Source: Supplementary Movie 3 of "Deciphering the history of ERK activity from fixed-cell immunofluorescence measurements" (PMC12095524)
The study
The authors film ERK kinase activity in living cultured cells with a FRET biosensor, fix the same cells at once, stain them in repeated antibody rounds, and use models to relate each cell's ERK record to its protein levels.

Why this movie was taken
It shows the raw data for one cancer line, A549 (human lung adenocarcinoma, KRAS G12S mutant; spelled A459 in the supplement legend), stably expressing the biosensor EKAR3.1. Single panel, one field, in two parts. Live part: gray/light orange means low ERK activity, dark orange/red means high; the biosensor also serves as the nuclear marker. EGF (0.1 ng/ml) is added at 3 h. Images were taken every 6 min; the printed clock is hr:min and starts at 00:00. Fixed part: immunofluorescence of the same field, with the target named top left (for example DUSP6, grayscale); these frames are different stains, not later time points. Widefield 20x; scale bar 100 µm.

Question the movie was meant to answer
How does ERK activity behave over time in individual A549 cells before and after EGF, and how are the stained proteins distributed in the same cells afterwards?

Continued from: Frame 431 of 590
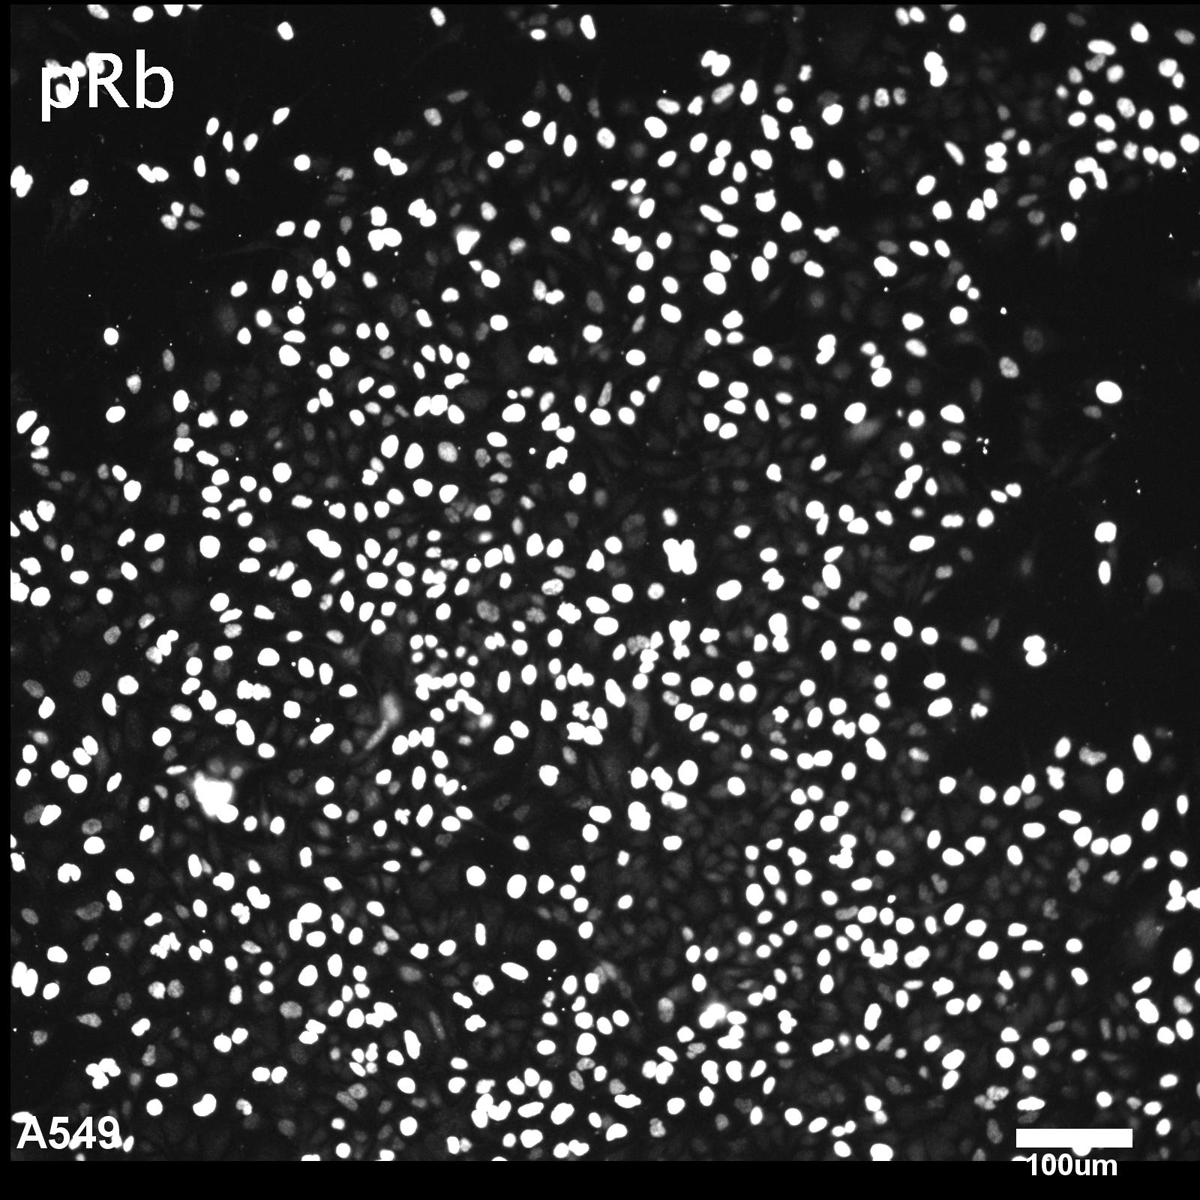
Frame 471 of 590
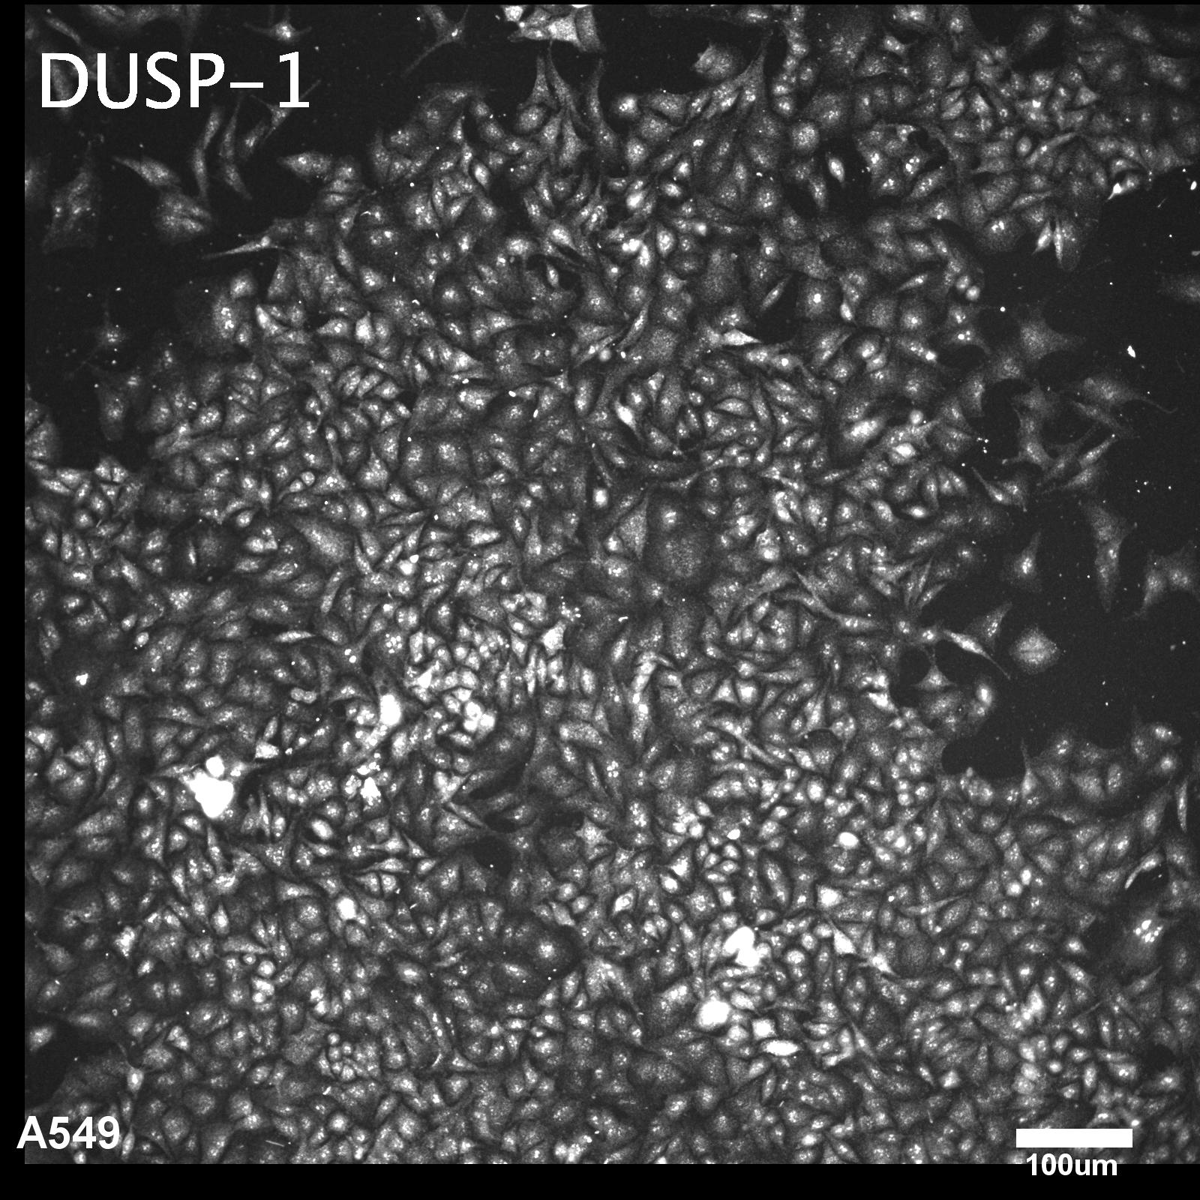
Phospho-EGFR in these fixed A549 cells forms small puncta, often ringing the nucleus, including in the isolated gap cells. In other cells, ligand drives active EGFR into endosomes that gather near the nucleus, so this fits internalised receptor and my earlier idea that receptor loss from the surface aids adaptation. The pattern is broadly similar among cells, without an obvious subgroup matching the ERK mosaic, which points to differences downstream of the receptor. However, the signal is weak and puncta also lie on bare substrate, so nonspecific antibody probably contributes.

DUSP-1, a short-lived phosphatase that inactivates nuclear MAPKs, fills the cell bodies, is raised over nuclei and forms small clustered nuclear spots, resembling the nucleoli that c-Jun spared. DUSP-1 is normally nuclear but not nucleolar, so the spots may be off-target binding. Yet the nuclear signal rises and falls with Egr-1 (rank correlation 0.65) and phospho-c-Fos (0.60), as an immediate-early feedback gene should, so part of it is probably real. It does not follow the final ERK reading, and barely follows pRb (0.14), so it tracks a recent transcriptional burst or stress input better than cycle commitment. Compact cells are again brightest, and the broad central pair stays dim, consistent with flatness.

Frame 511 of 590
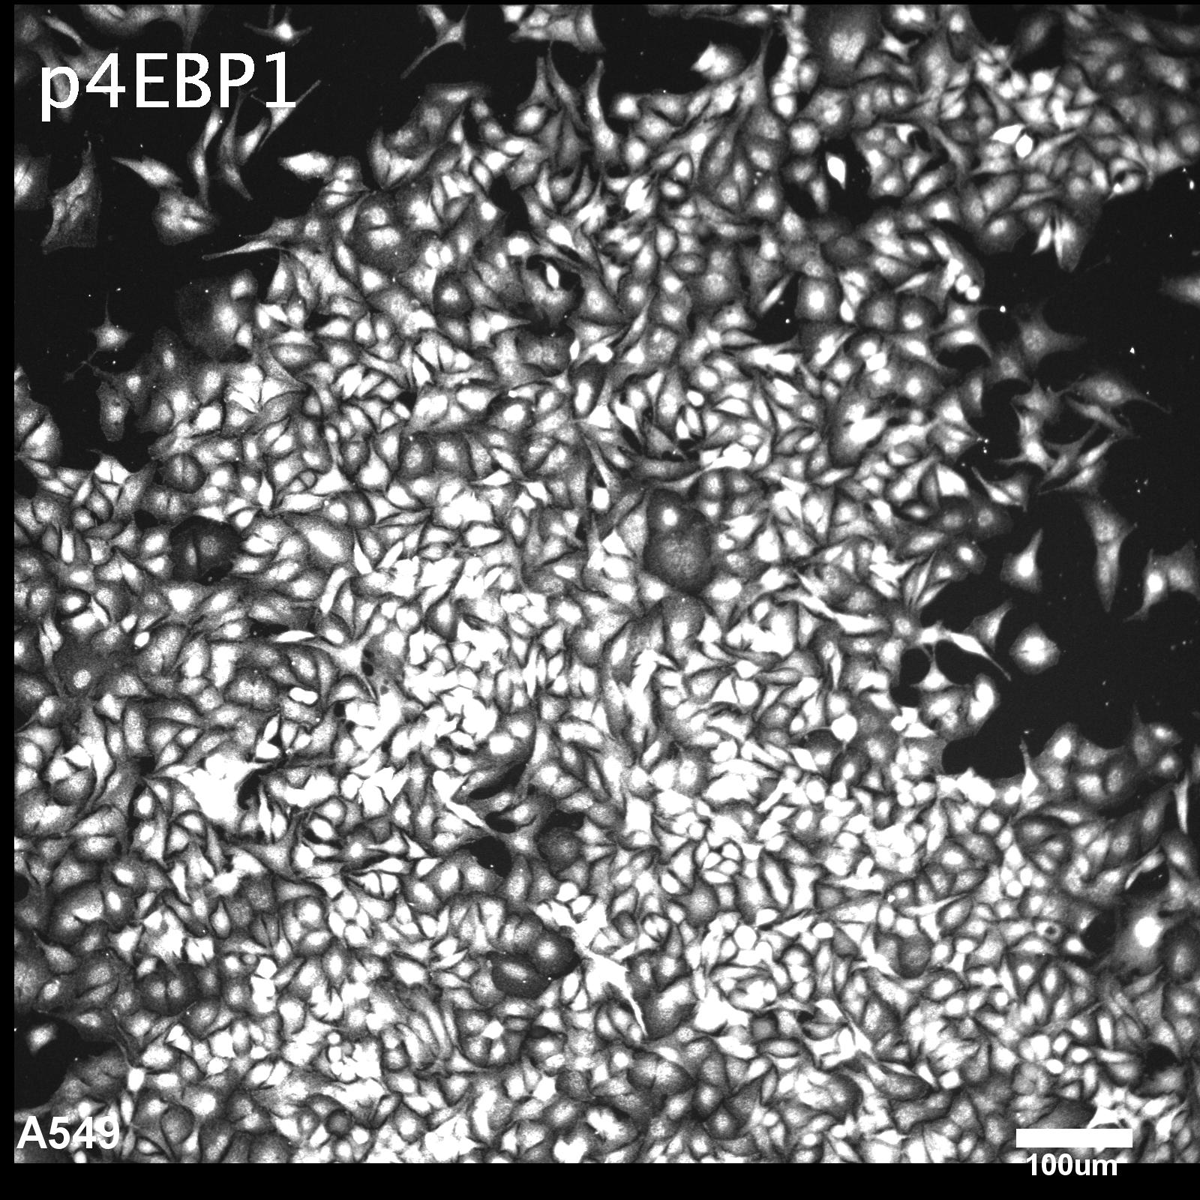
These fixed A549 cells contain NF1 mainly in the cytoplasm, often rimming dimmer nuclei. NF1 is a GAP that speeds GTP hydrolysis by RAS; KRAS G12S resists it, but wild-type RAS does not, so NF1 could help switch off the EGF-driven part of the signal. Its signal ranks cells almost as total GSK3β does (correlation 0.92), so it mostly reflects cell thickness, and it shows no mosaic matching ERK. Abundance alone is therefore unlikely to set the ERK states; activity or recruitment by SPRED could still differ. Using this shared thickness pattern as a reference, phospho-ERK agrees better with the final sensor reading, rising from 0.23 to 0.43.

Phosphorylated 4E-BP1 is strong in most cells, often brightest over the nucleus. mTORC1 phosphorylates 4E-BP1, freeing eIF4E for cap-dependent translation, so growth signalling probably continues although ERK has largely adapted; its level is unrelated to ERK once thickness is considered. A nuclear 4E-BP1 pool is known, but thickness over the nucleus also adds signal, and saturation hides ranking in crowded areas. The central paired nuclei, bright for c-Myc, are modest here, so the two growth signals need not rise together. Isolated gap cells range from dim to bright, including the bright abutting pair, so crowding, although it goes with higher signal, is not required.

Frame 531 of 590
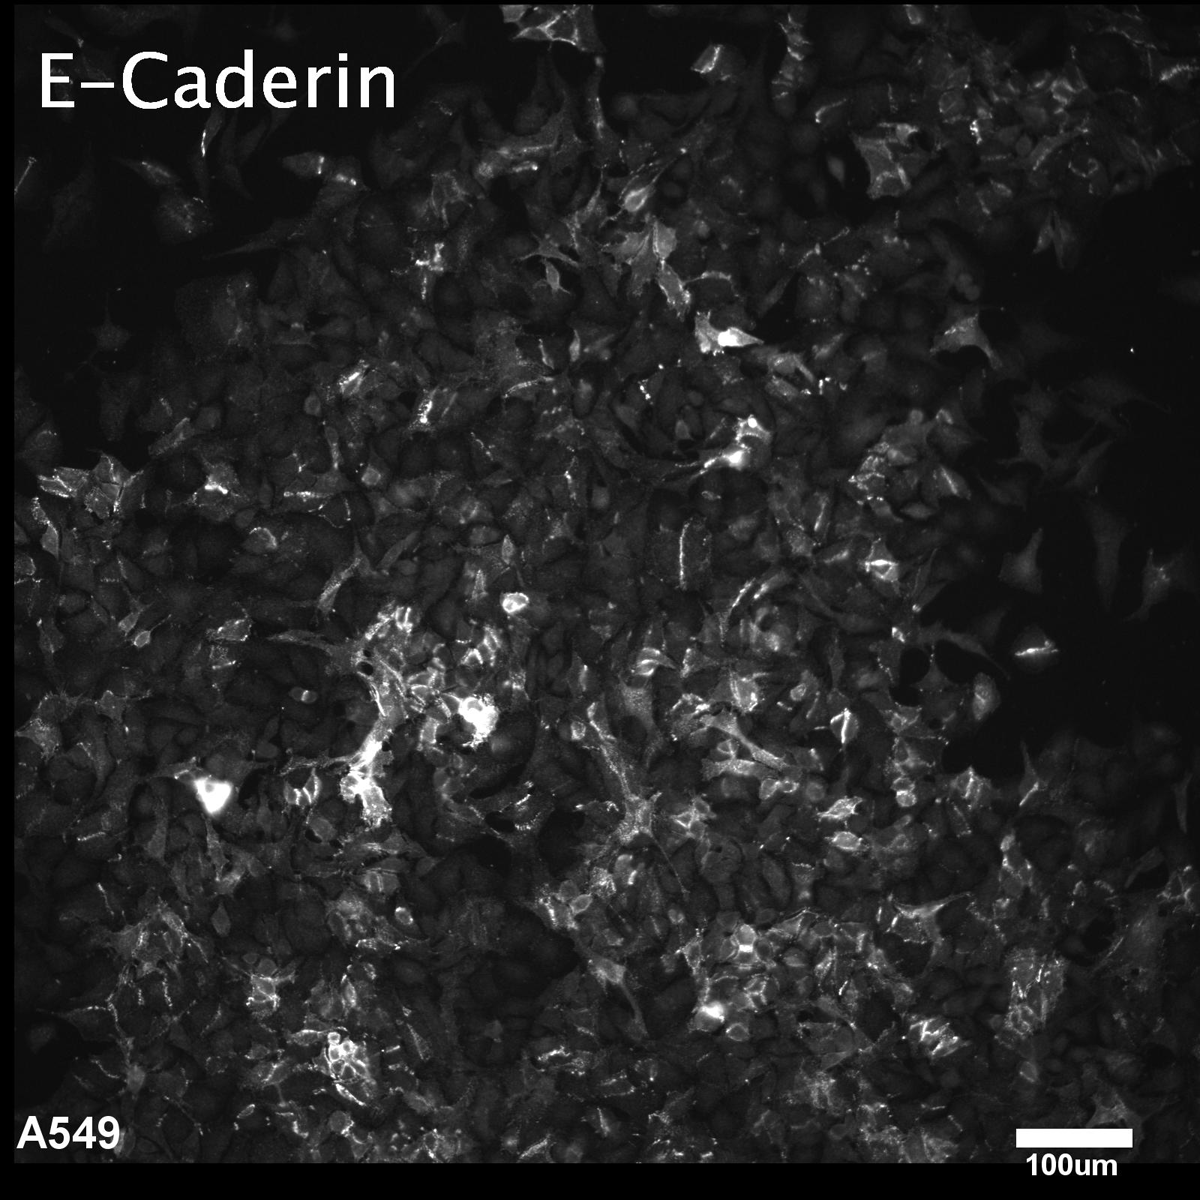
These fixed A549 cells hold E-cadherin unevenly. Some small groups outline their shared borders with it, often as beaded or broken lines, while many equally crowded neighbours barely stain. E-cadherin binds its own kind across cell contacts, so a junction needs both partners to contribute. Crowding alone therefore does not build junctions here, and the patchiness fits a population spread between epithelial and mesenchymal states, perhaps inherited within families of cells. In other cancers, ERK and Fra-1 raise ZEB1, which represses the E-cadherin gene; widespread Fra-1 may contribute, but this stain alone cannot show that. The brightest compact groups left of centre, also saturated for phospho-4E-BP1, probably add thickness or stacking.

Most isolated gap cells are faint, but a bright line runs between the two abutting nuclei in the right-hand gap, so they are two joined cells, perhaps sisters that kept similar ERK histories. A second beaded line runs between the two central nuclei. Together with their unequal Egr-1, it makes two flat cells joined by a junction much more likely than one binucleate or polyploid cell.

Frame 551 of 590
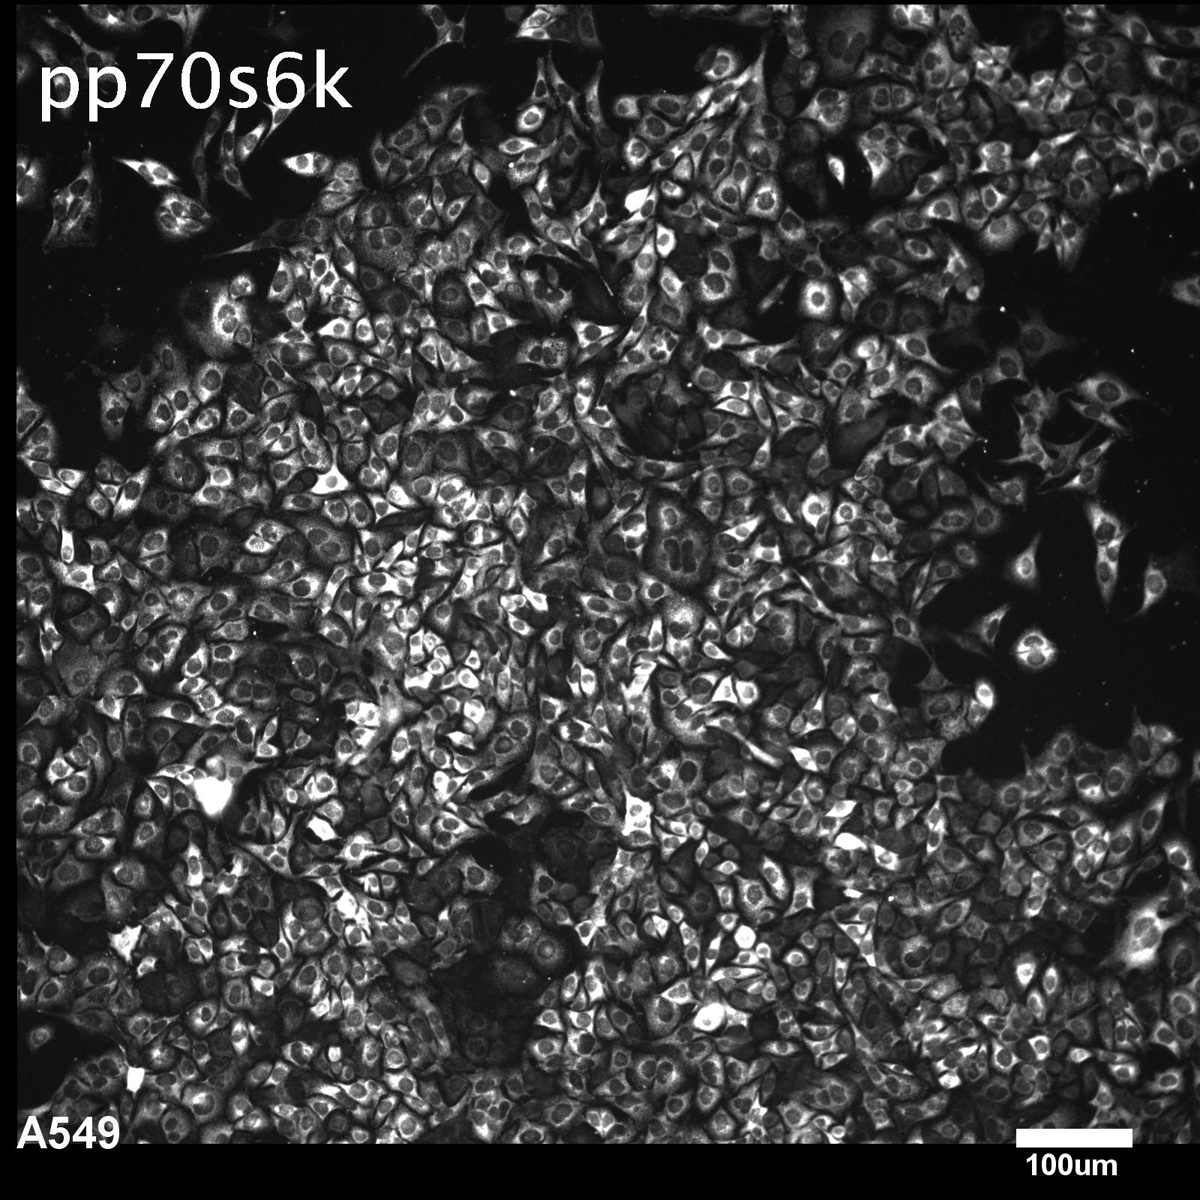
These fixed A549 cells hold phospho-p70S6K almost throughout the population, mainly in cytoplasm around darker nuclei, so growth signalling does not share the patchiness of E-cadherin. mTORC1 activates p70S6K, which phosphorylates S6 and eIF4B to support translation. With the broad phospho-4E-BP1 stain, this points to mTORC1 activity continuing in most cells, including many ERK-low ones, probably fed by nutrients and PI3K-AKT. Unlike phospho-4E-BP1, however, it tends to be higher in cells with higher final ERK (rank correlation about 0.2). ERK and RSK can add input to p70S6K, and some phospho-p70S6K antibodies also read phosphorylated RSK and MSK [PMC3776792], so this is not pure mTORC1 output. Compact cells are brightest and broad cells, including a patch below the centre, are dim, so thickness again contributes. Isolated gap cells also stain, so crowding is not required.

The central paired nuclei appear as dark parallel ovals, with the E-cadherin line falling between them. They are most likely two adjoining cells. They have lain side by side since filming began, so if they are sisters, their division was at least 19 h ago, and both are again pRb-bright.

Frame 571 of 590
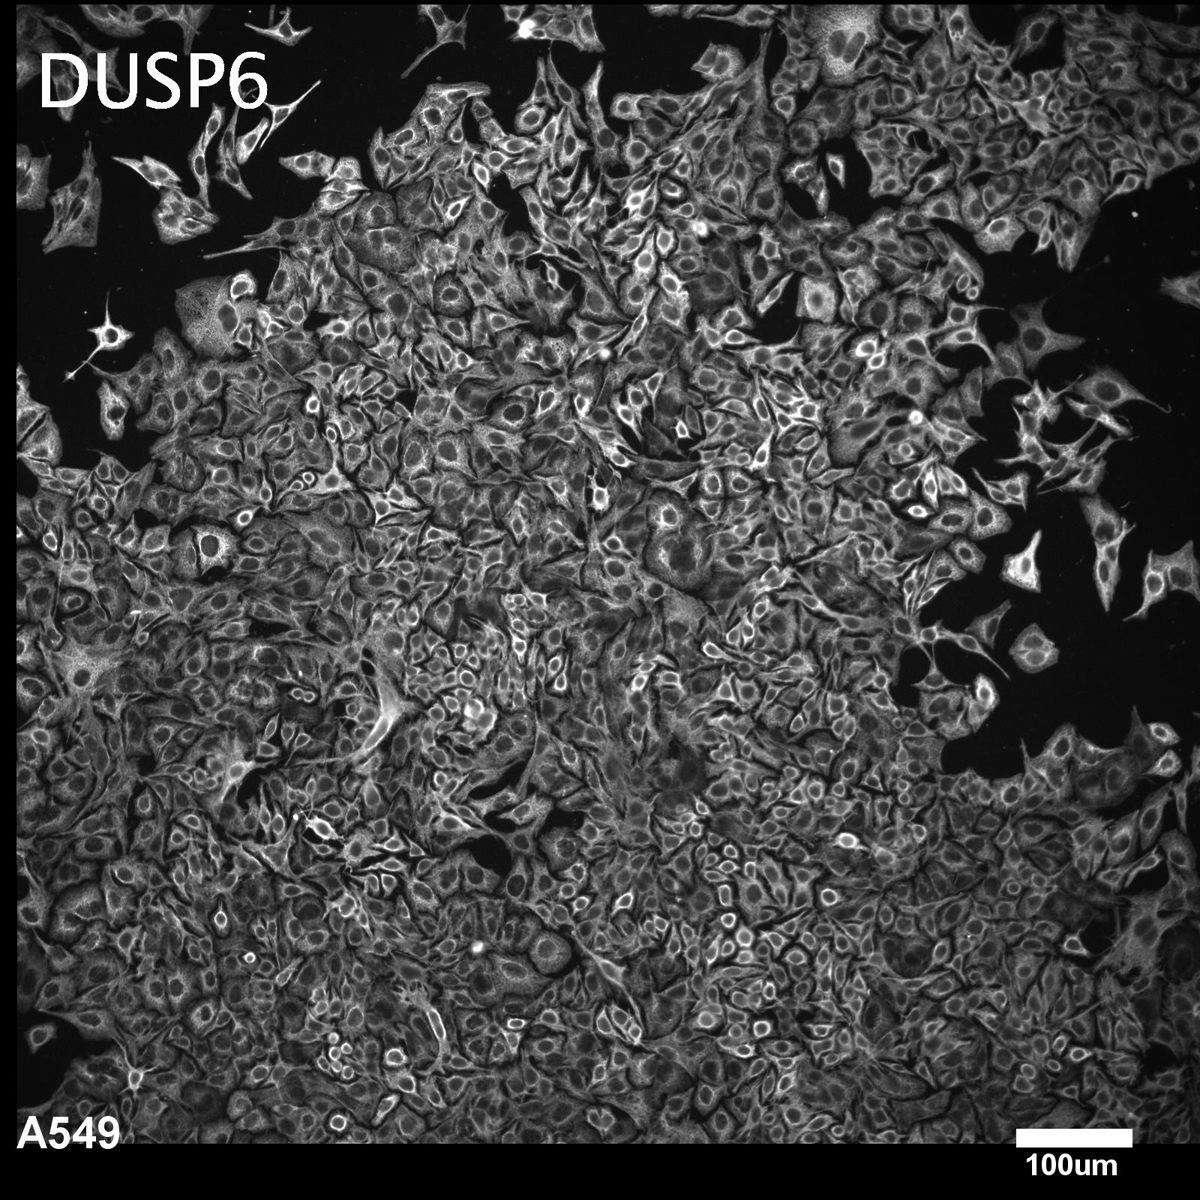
DUSP6 spreads through the cytoplasm of nearly all these fixed A549 cells and leaves most nuclei dark, as expected for a phosphatase that nuclear export keeps in the cytoplasm, where it binds and dephosphorylates ERK. ERK induces DUSP6, so high-ERK cells might carry more of it, yet matched cells show almost no relation between its level and their final ERK reading. In A549 and other mutant lung lines, removing DUSP6 raises phospho-ERK about 1.5-fold [PMC6298772], so it can restrain ERK in the whole population without creating the differences between cells. This weakens my earlier suggestion that DUSP6 abundance sets the mosaic, although it could have differed during adaptation hours before. The fibrous texture, bright nuclear rims and extension into thin processes resemble a cytoskeletal network, so off-target binding probably contributes and could hide a real link.

Broad cells below the centre, dim for phospho-p70S6K, stain much like their neighbours here, so they have intact cytoplasm and may truly have lower growth signalling. The central nuclei lie within one rounded outline, with DUSP6 gathered on their outer sides and no border between them; two flat cells pressed together remain the better reading, given their E-cadherin line and unequal Egr-1.

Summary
These A549 cells balance ERK input against phosphatases and feedback, and EKAR3.1 reads that balance. At 00:00 most cells are low despite KRAS G12S; about 6% are high, some of them dividing, and half of these readings are gone within an hour. EGF raises the high share from 7% at 03:00 to about 70% by 03:12, so mutant KRAS had left signalling capacity unused. It falls to 53% by 04:54, 36% by 08:00 and about 24% by 18:00, probably through induced feedback, receptor internalisation and ligand depletion. Within this decline many cells keep their rank, while others switch or show slow fluctuations, commonly lasting 30 to 60 min. Divisions are few, at least two cells die, and sensor-bearing nuclei do not increase.

Fixed stains then sample the endpoint. Egr-1, phospho-c-Fos and nuclear DUSP-1 vary together as an immediate-early group; Fra-1 and c-Jun vary together as a separate AP-1 pair. pRb is nearly two-state and goes with c-Myc, suggesting a cell-cycle switch downstream of graded signalling. Growth-pathway stains are widespread although ERK has largely adapted. DUSP6 and NF1 show no mosaic, so their abundance alone probably does not set ERK levels.

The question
The movie answers the live part well: ERK is mostly low with high exceptions before EGF (frames 1–29), rises within minutes (frame 33), and adapts into an uneven mosaic with slow fluctuations (frames 81–190). Saturated nuclei hide part of the response, and about two in five nuclei lack detectable sensor.

The stains show distribution well: nuclear Egr-1, Fra-1 and c-Jun (frames 211–310), two-state pRb (431), mainly cytoplasmic RSK1 and DUSP6 (311, 571), and patchy E-cadherin (531). Cell thickness and probable off-target binding complicate several. Matching about 600 cells links history to protein only modestly. Phospho-ERK agrees best with the final sensor reading (rank correlation 0.23, or 0.43 after allowing for thickness); Egr-1, c-Jun, Fra-1 and phospho-p70S6K follow at about 0.2, and DUSP6 not at all. No single stain reads out a cell's ERK history. Residual EKAR3.1 does not explain c-Myc or pRb.

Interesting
The pair in the right-hand gap is low at 00:00, switches on with EGF, and weakens without returning to baseline by the end. An E-cadherin line separates its two pRb-bright nuclei, so these are two joined cells, perhaps sisters sharing an ERK state. The prolonged activity is fairly certain, its cause is not; lineage tracking and late EGFR or MEK inhibition would test it.

Two flower-shaped nuclei near the centre start ERK-high, keep their form through filming, and show the same lobes in DNA. Both are rich in c-Myc, phospho-c-Fos and EZH2 but nearly lack Fra-1 and c-Jun. They are misshapen interphase nuclei (fairly high confidence), perhaps in an unusual AP-1-low state (low confidence). Lamin staining and filming from the preceding division would test this.

Two large parallel nuclei near the centre lie side by side throughout, both answer EGF, yet only one is strong for Egr-1, and E-cadherin runs between them. Neighbours with similar ERK records can thus differ sharply in immediate-early output. Membrane staining and live Egr-1 reporters would show whether this is pulsing or a lasting difference.

